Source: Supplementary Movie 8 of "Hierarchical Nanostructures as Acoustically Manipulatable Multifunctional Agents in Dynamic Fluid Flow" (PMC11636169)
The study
The authors make flower-like microparticles (MPs) built from nanosheets and test how they respond to focused ultrasound (FUS) in flowing liquids, in tubes, microfluidic channels and living mice.

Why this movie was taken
It is part of the in vivo test. The femoral vein of an anaesthetised female Foxn1nu nude mouse is imaged by optoacoustic tomography: laser pulses are absorbed and the resulting ultrasound is detected. The same 512-element array delivers FUS (3 MHz), alternating with imaging at about 20 volumes per second. False colour shows signal strength (dark purple low, yellow-white high). Blood gives signal through haemoglobin; the injected zinc oxide MPs carry indocyanine green (ICG@PDA-ZnO), which absorbs near 800 nm. Title cards separate recordings before and after tail-vein injection. Views are labelled xy-plane and real-time, with FUS on/off labels. The yellow arrow probably marks flow direction (not stated for this movie). The frame label gives 2.5 mg/mL MPs; the text says 1 mg/mL. No scale bar or clock is visible in the frames seen.

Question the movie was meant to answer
Does the optoacoustic signal in the vein change when FUS is switched on or off, without and with the MPs, and where?

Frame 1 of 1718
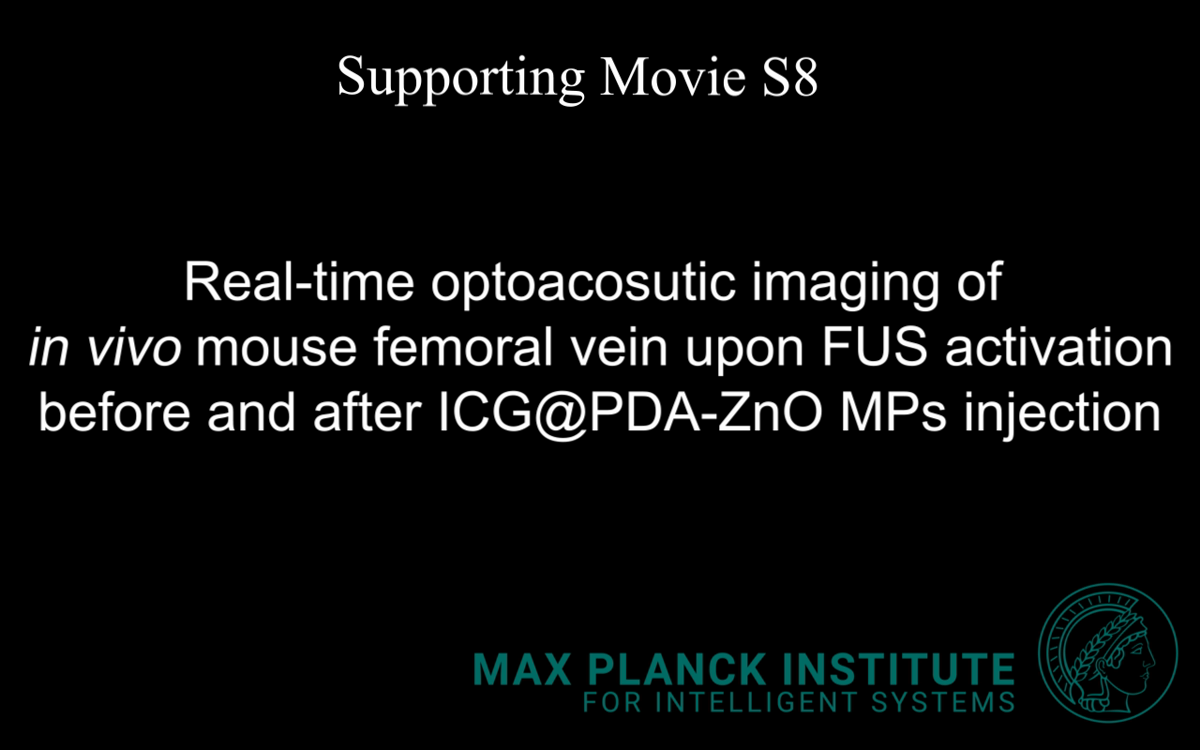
The femoral vein drains the mouse hindlimb, carrying deoxygenated blood toward the heart at low pressure, so particles in it are pushed along more gently than in the neighbouring artery. Its native optoacoustic signal comes from haemoglobin: packed red cells absorb each laser pulse, warm and expand slightly, and emit ultrasound. Particles injected into the tail vein would not reach the femoral vein directly; they must first pass through the heart and lungs, then the arteries and limb capillaries, so only those that survive filtration in the lung and capture by liver and spleen macrophages can return here. Those that arrive should add near-infrared absorption from indocyanine green to that of blood.

The experiment asks whether focused ultrasound can hold or gather such particles against venous flow. Acoustic radiation force and streaming could do so, which would probably appear as local signal gain at the focus that disperses when the sound stops. The pre-injection recording is the key control, since ultrasound might itself alter the signal by warming tissue, shifting red cells, compressing the vein or interfering with detection.

For now only the title card is shown, announcing recordings before and after injection; no vessel is visible, so the vein's baseline is still unknown.

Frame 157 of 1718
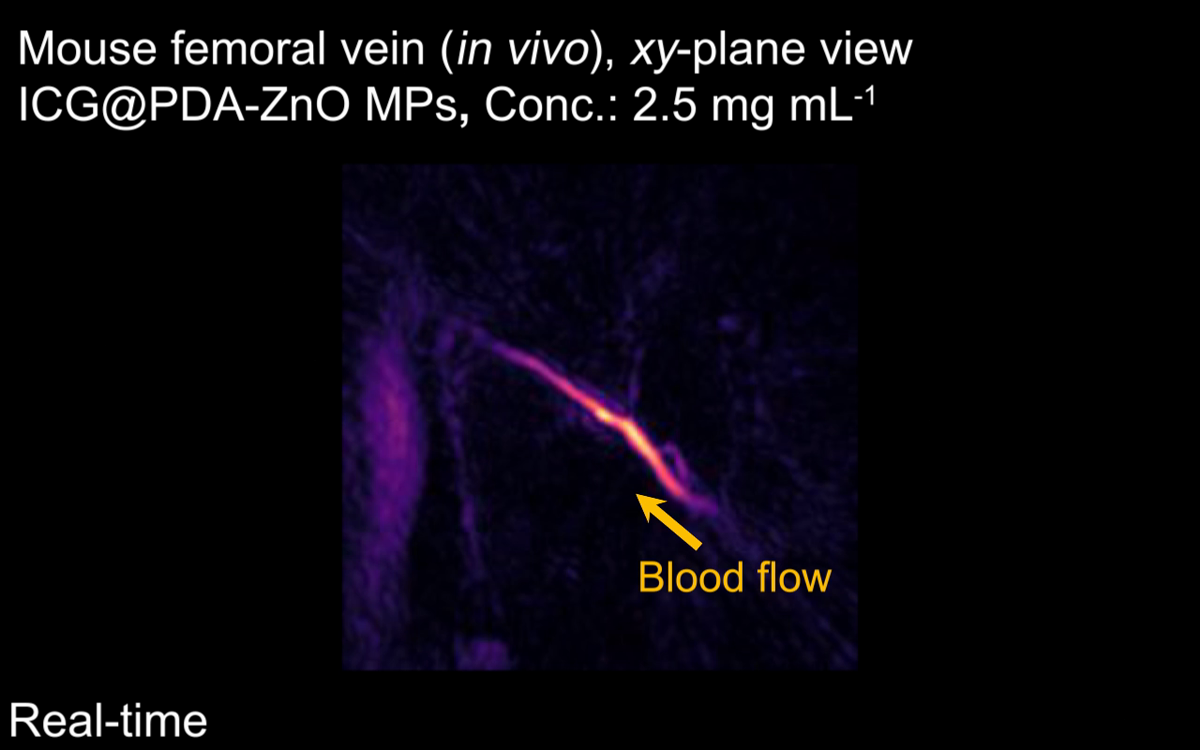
Blood fills the femoral vein and makes it the strongest absorber in the thigh, standing out as one continuous narrow vessel against weakly absorbing tissue. The arrow, labelled blood flow, runs parallel to the vessel and presumably points toward the trunk; a single view cannot show the blood moving. A faint side vessel meets the middle segment, and a small loop lies beside the vein farther upstream, probably small tributaries whose thinner blood columns absorb less light.

The signal already peaks along the middle of the vein, near that junction, and fades toward both ends. This need not mean more red cells there: the vein probably dips deeper at its ends, or light and detector sensitivity are greatest centrally. A later bright spot here must therefore exceed this existing peak to count as particle gathering. The caption names the particles, but neither injection status nor ultrasound state is marked, so their contribution cannot be told from haemoglobin's.

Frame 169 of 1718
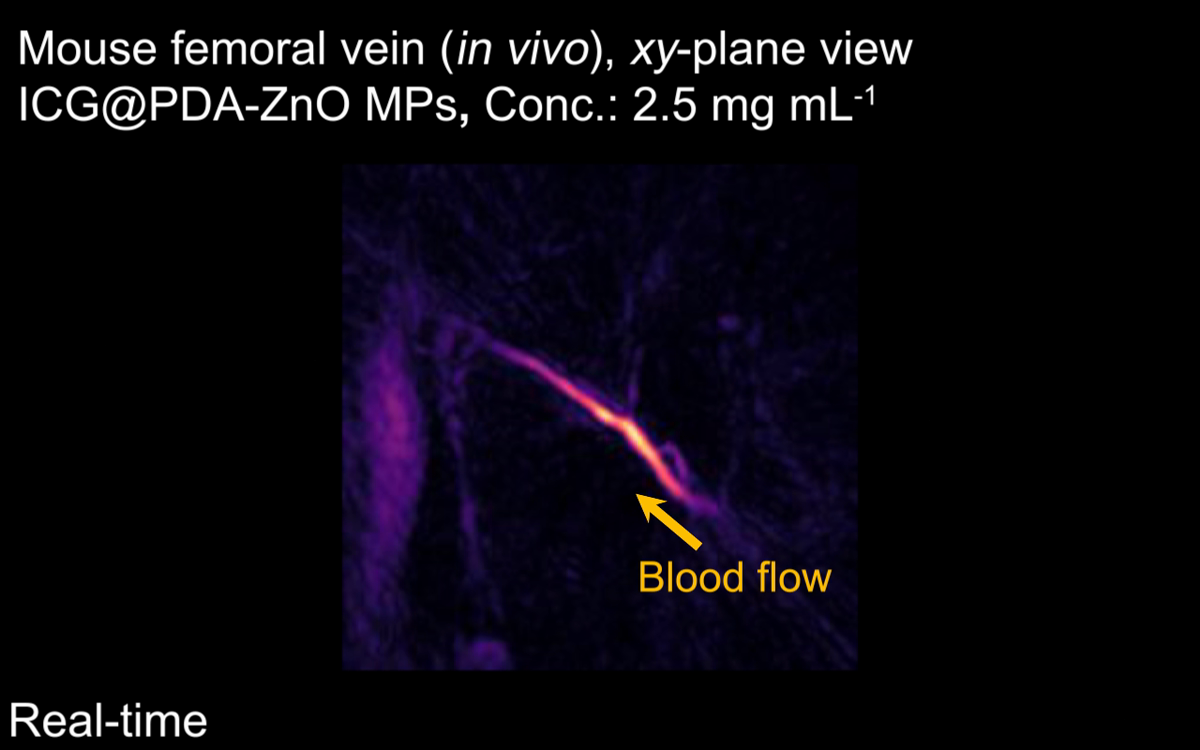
The vein stays filled and open, with the same course and width and no lasting rise in absorption, so haemoglobin probably still supplies most of its signal. One small site just downstream of the side-vessel junction is less steady: it briefly stands out as a compact point of strong absorption while the rest of the vein and the surrounding thigh look dimmer, then merges back into the vessel. Because vessel and tissue dim together, the display is probably rescaling to a stronger peak rather than blood leaving.

The point does not travel with the flow, and a weaker one was already at this site, so my earlier explanation by depth and sensitivity may cover the broad peak but not this spot. A small absorber cluster passing or pausing there could produce it, as could ultrasound interleaved with imaging or a detection fluctuation. With neither injection nor ultrasound status shown, and no persistence, this is not evidence of particle trapping.

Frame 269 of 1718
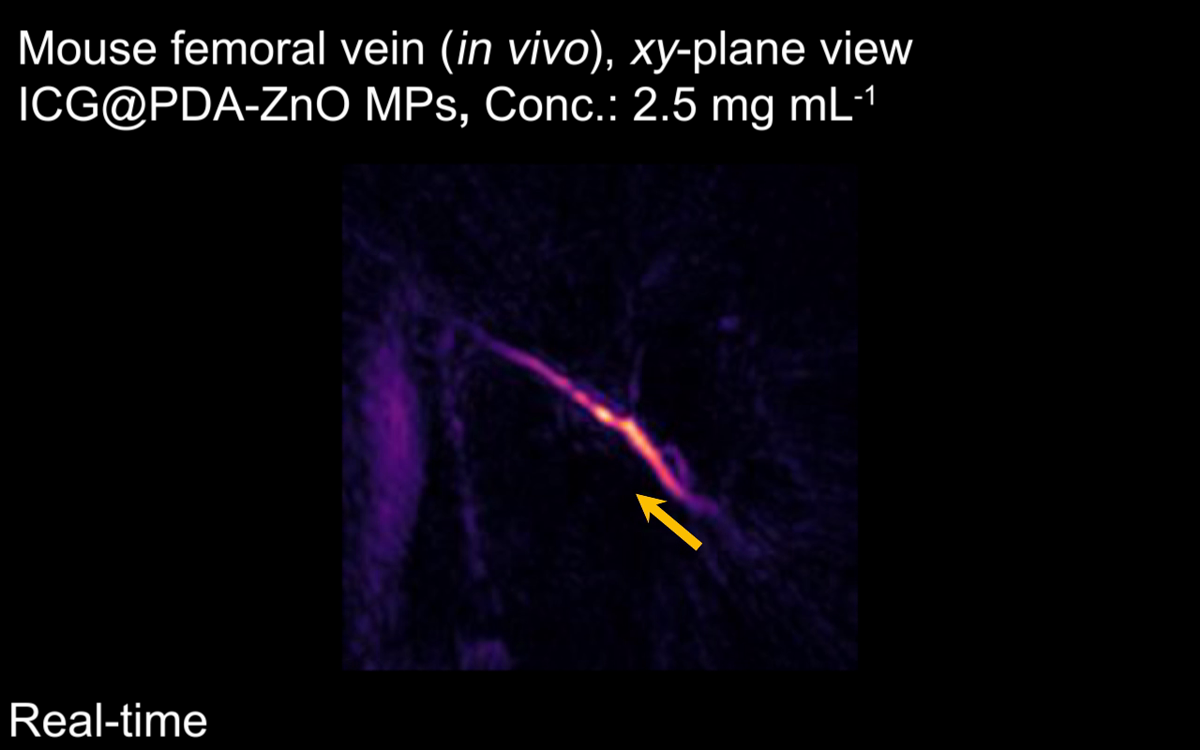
The blood column starts to lose its smoothness at one stretch downstream of the side-vessel junction, while the vein keeps its course and calibre and the upstream segment stays comparatively smooth. That stretch is steady against the thigh for most of the interval; over roughly the last 25 frames its signal falls by about a sixth and it breaks into beads.

The compact spot beside the junction behaves differently: it flashes in place, with vein and thigh dimming together, then merges back, at intervals of about 42 frames. That is 1.4 to 2.1 seconds at 20 to 30 frames per second, within the range of slow breathing under deep isoflurane (40 to 45 per minute in other mice, PMC10769950), so breathing is a candidate cause, with display rescaling exaggerating the contrast.

The new beading is not part of that rhythm. Sparse dye-loaded particles should also speckle the upstream vein, unless they enter through the side vessel. Ultrasound acting at a fixed site, uneven mixing at the junction or slight tissue motion fit better. No ultrasound or injection label is shown, so the cause stays open.

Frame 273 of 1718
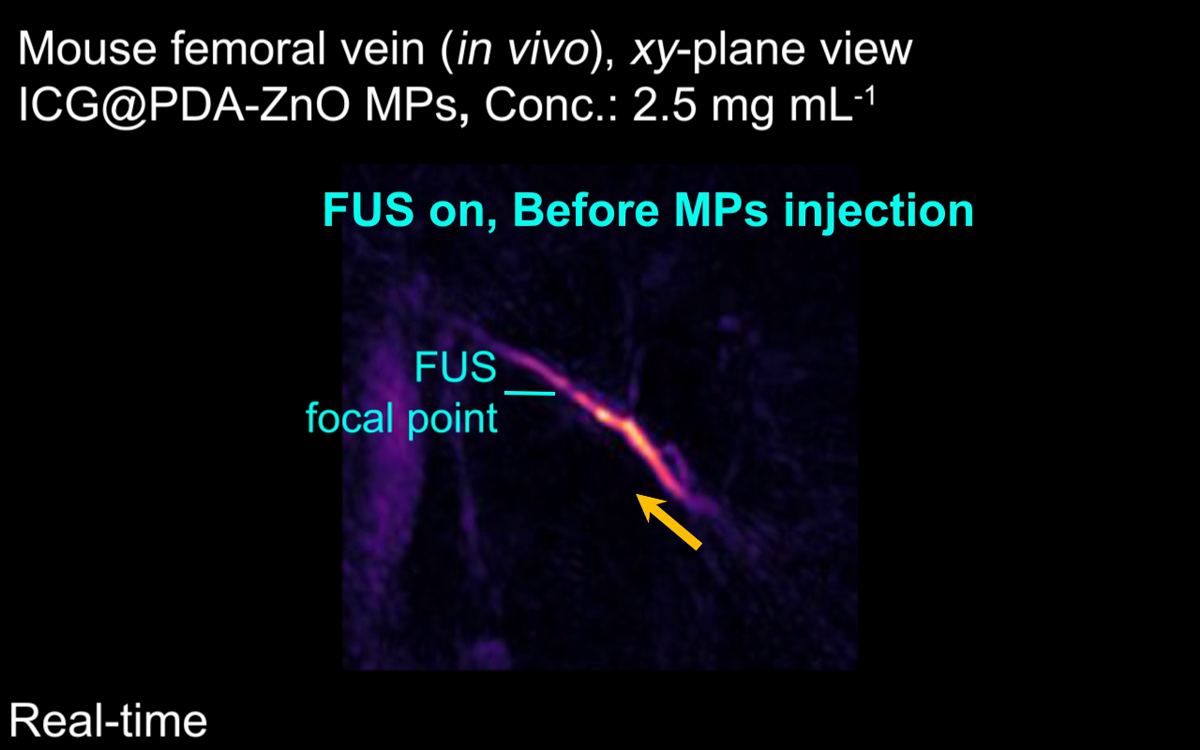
The vein still carries only native blood: the label now reads ultrasound on, before particle injection, so haemoglobin accounts for its signal. That rules out dye-loaded particles as the source of the beading; uneven mixing at the junction, slight motion or reconstruction remain possible.

The marked focus lies on the downstream stretch of the vein, just past the compact spot, exactly where the column began to dim and bead about 25 frames before the label. The place fits an ultrasound effect and the timing suggests the sound may have started before its label. Over the few frames since, blood there shows no new peak and the shallow dip stays about as it was.

Red cells are small and differ only modestly from plasma in density and compressibility, so radiation force on each is weak, and they already crowd the vein. The soft venous wall is a likelier thing to yield. Strong heating is not evident, as signal at the focus has fallen and not risen, though this interval is too short to exclude slower effects.

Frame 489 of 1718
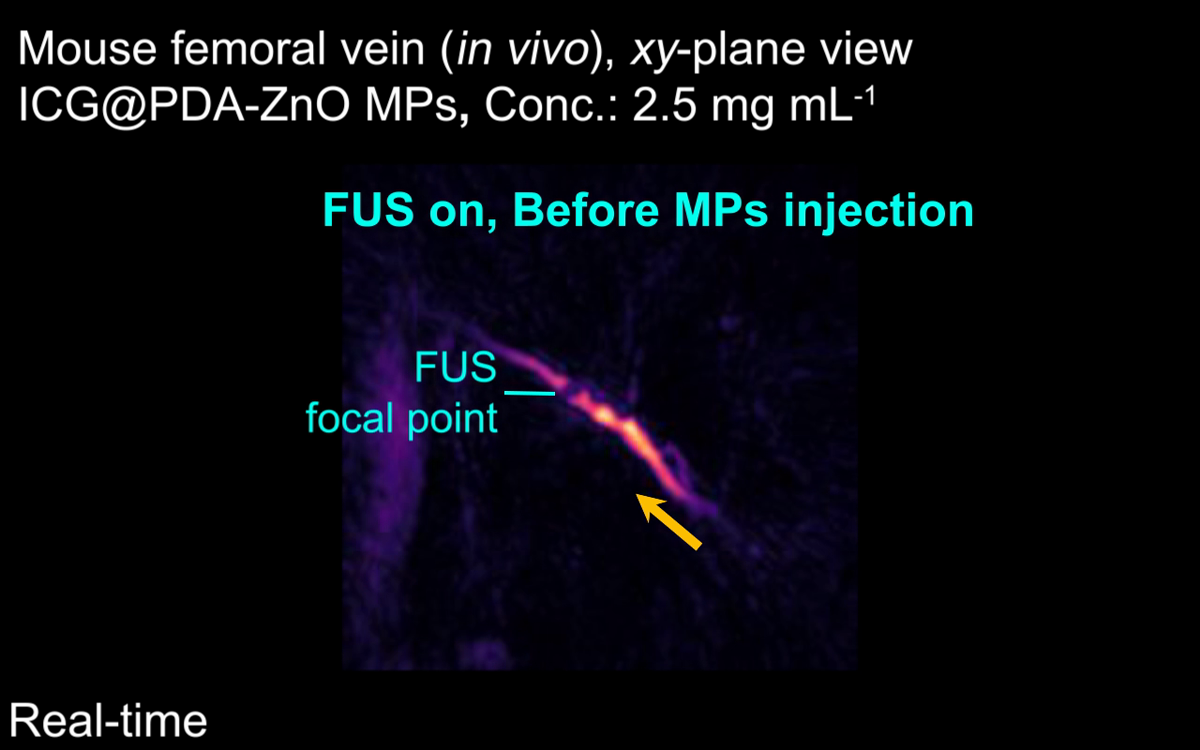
The vein loses haemoglobin signal locally at the ultrasound focus: the shallow dip there deepens into a short, dim break within about 25 frames of the label, and signal relative to the thigh settles at roughly half its starting level. The break then stays at the same place to the end of the interval.

Radiation force on the soft venous wall and surrounding tissue could flatten the vein or push it slightly, since venous pressure is low; displaced red cells are another possibility. Pulse-induced motion or interference with detection could produce the same break without removing blood. Heating alone fits poorly, because warmer blood normally gives a stronger optoacoustic signal.

Blood still fills the vein on both sides, so a complete block is unlikely, but the column just upstream of the junction gradually widens by about a fifth. That would fit blood backing up behind a partial narrowing, although the farther upstream vein does not widen. The compact spot between junction and break keeps its place, broadens slightly and flickers. Without particles, ultrasound is thus accompanied by local signal loss, not accumulation at the focus; the same break after injection would not itself indicate particles.

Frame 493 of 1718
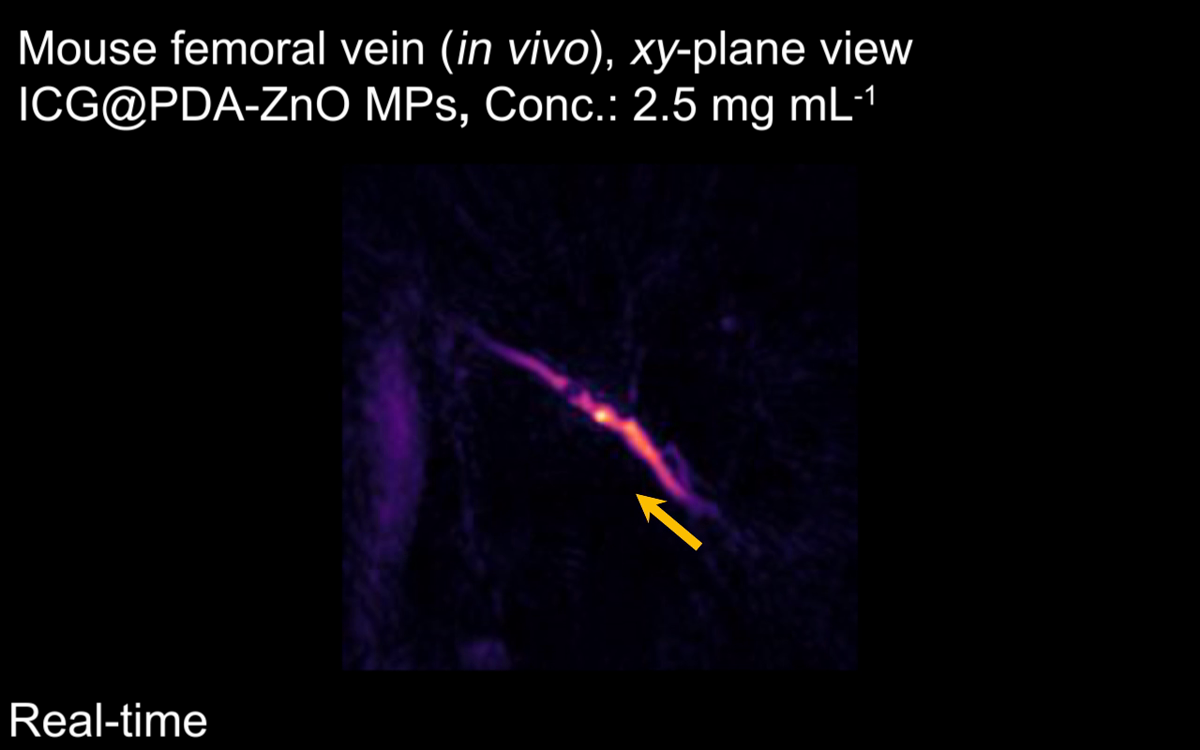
The vein has not visibly recovered: the ultrasound label and focus marker have gone, yet the short dim break in the blood column remains at the same place, with filled vein on both sides. If the missing label means ultrasound has stopped, interference with detection should end at once, and flowing blood would normally replace displaced red cells quickly. A break that persists would then weaken both explanations, and simple radiation push on the wall too, although a soft vein may take a moment to reopen. Only a few frames have passed and no "off" label is shown, so the sound may still be on, or the displayed volume may lag.

The compact spot near the side-vessel junction stands out more sharply, while blood just upstream looks slightly dimmer. This is within its earlier flicker, and rescaling could explain it, so it is not evidence of red cells gathering. Whether the break fills in over the next seconds will be the better test of ultrasound as its cause.

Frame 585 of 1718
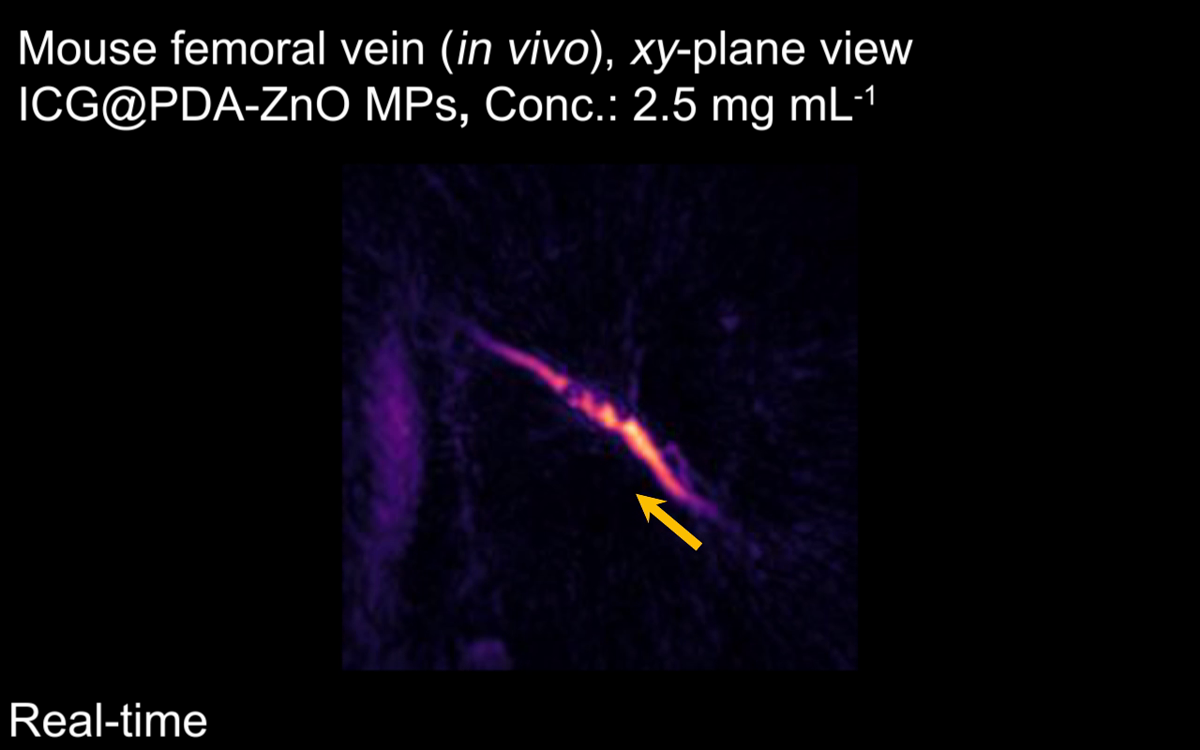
The whole vein starts to gain signal while the dim break at the focus persists. From about 30 frames into the interval the faint ends of the vein brighten against the thigh, the trunk end by about a third and the upstream end by about a fifth, and the column above the junction widens further. Because both ends change together over a few seconds, this is a limb-wide or systemic change and not something happening only at the focus.

Dye-loaded particles or released dye arriving with the circulation would do this, as would a fuller vein after an injected volume. No label marks the injection, so native blood filling a dilating vein cannot be excluded.

The break fills only slightly and still separates filled vein on both sides. Interference and displaced red cells should clear within this time if the sound had stopped, so either ultrasound continues unlabelled or a slower cause holds the site. The label is a poor guide, since dimming also began before it appeared. A clot is unsupported: the upstream widening could suggest some obstruction, but the trunk end brightens too. The compact spot flickers, sometimes equalling the upstream peak, and no cluster leaves downstream.

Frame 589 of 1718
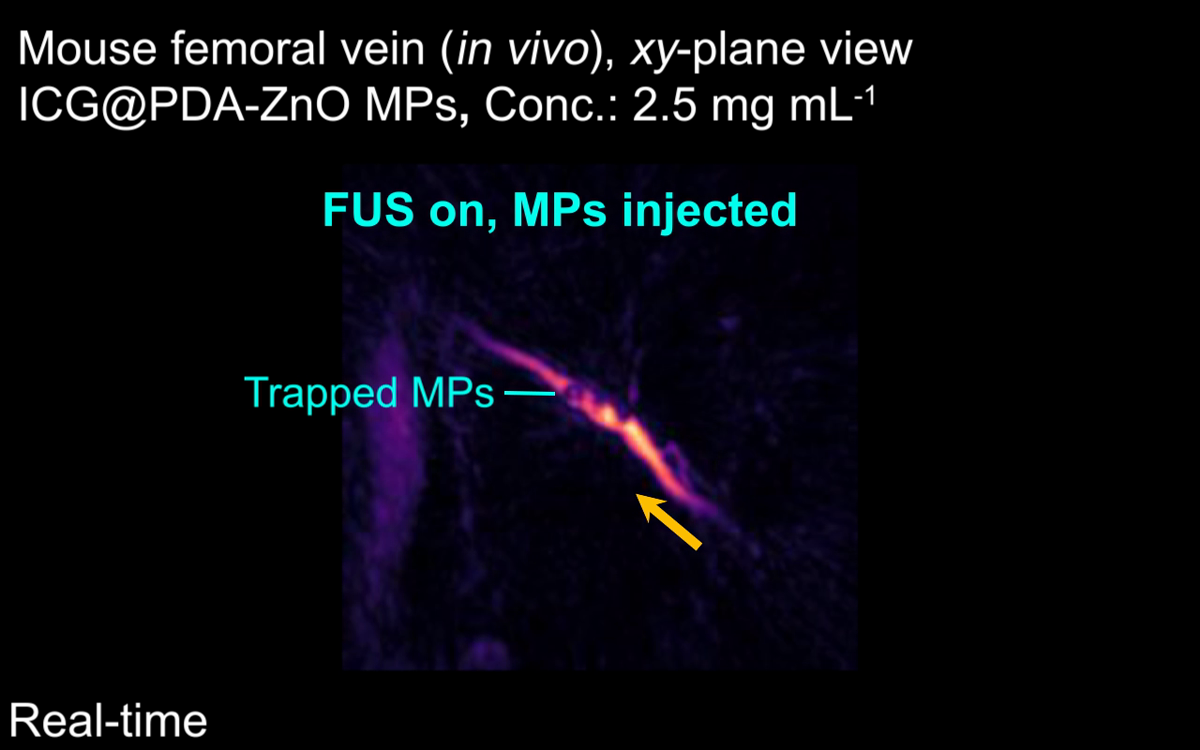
The blood may now carry ICG-loaded particles, since the label reads ultrasound on after injection. Nothing jumps when the label appears: the vein-wide brightening was already under way, so absorbing material or extra blood volume probably began arriving before this frame. "Trapped MPs" marks the dim, mottled break at the earlier ultrasound focus, with filled vein on both sides; a faint curl is just discernible within it.

Particles held there by radiation force or streaming should add near-infrared absorption and raise the signal above the neighbouring blood, yet the site stays dimmer than both flanks. A cluster could displace red cells or distort the signal, but a break at the same site appeared under ultrasound before injection, so trapping is the authors' reading and not something this frame shows by itself. The vein's gain along its whole length fits circulating dye better than local capture. A signal that grows here faster than in the rest of the vein, and is lost when ultrasound stops, would be stronger evidence.

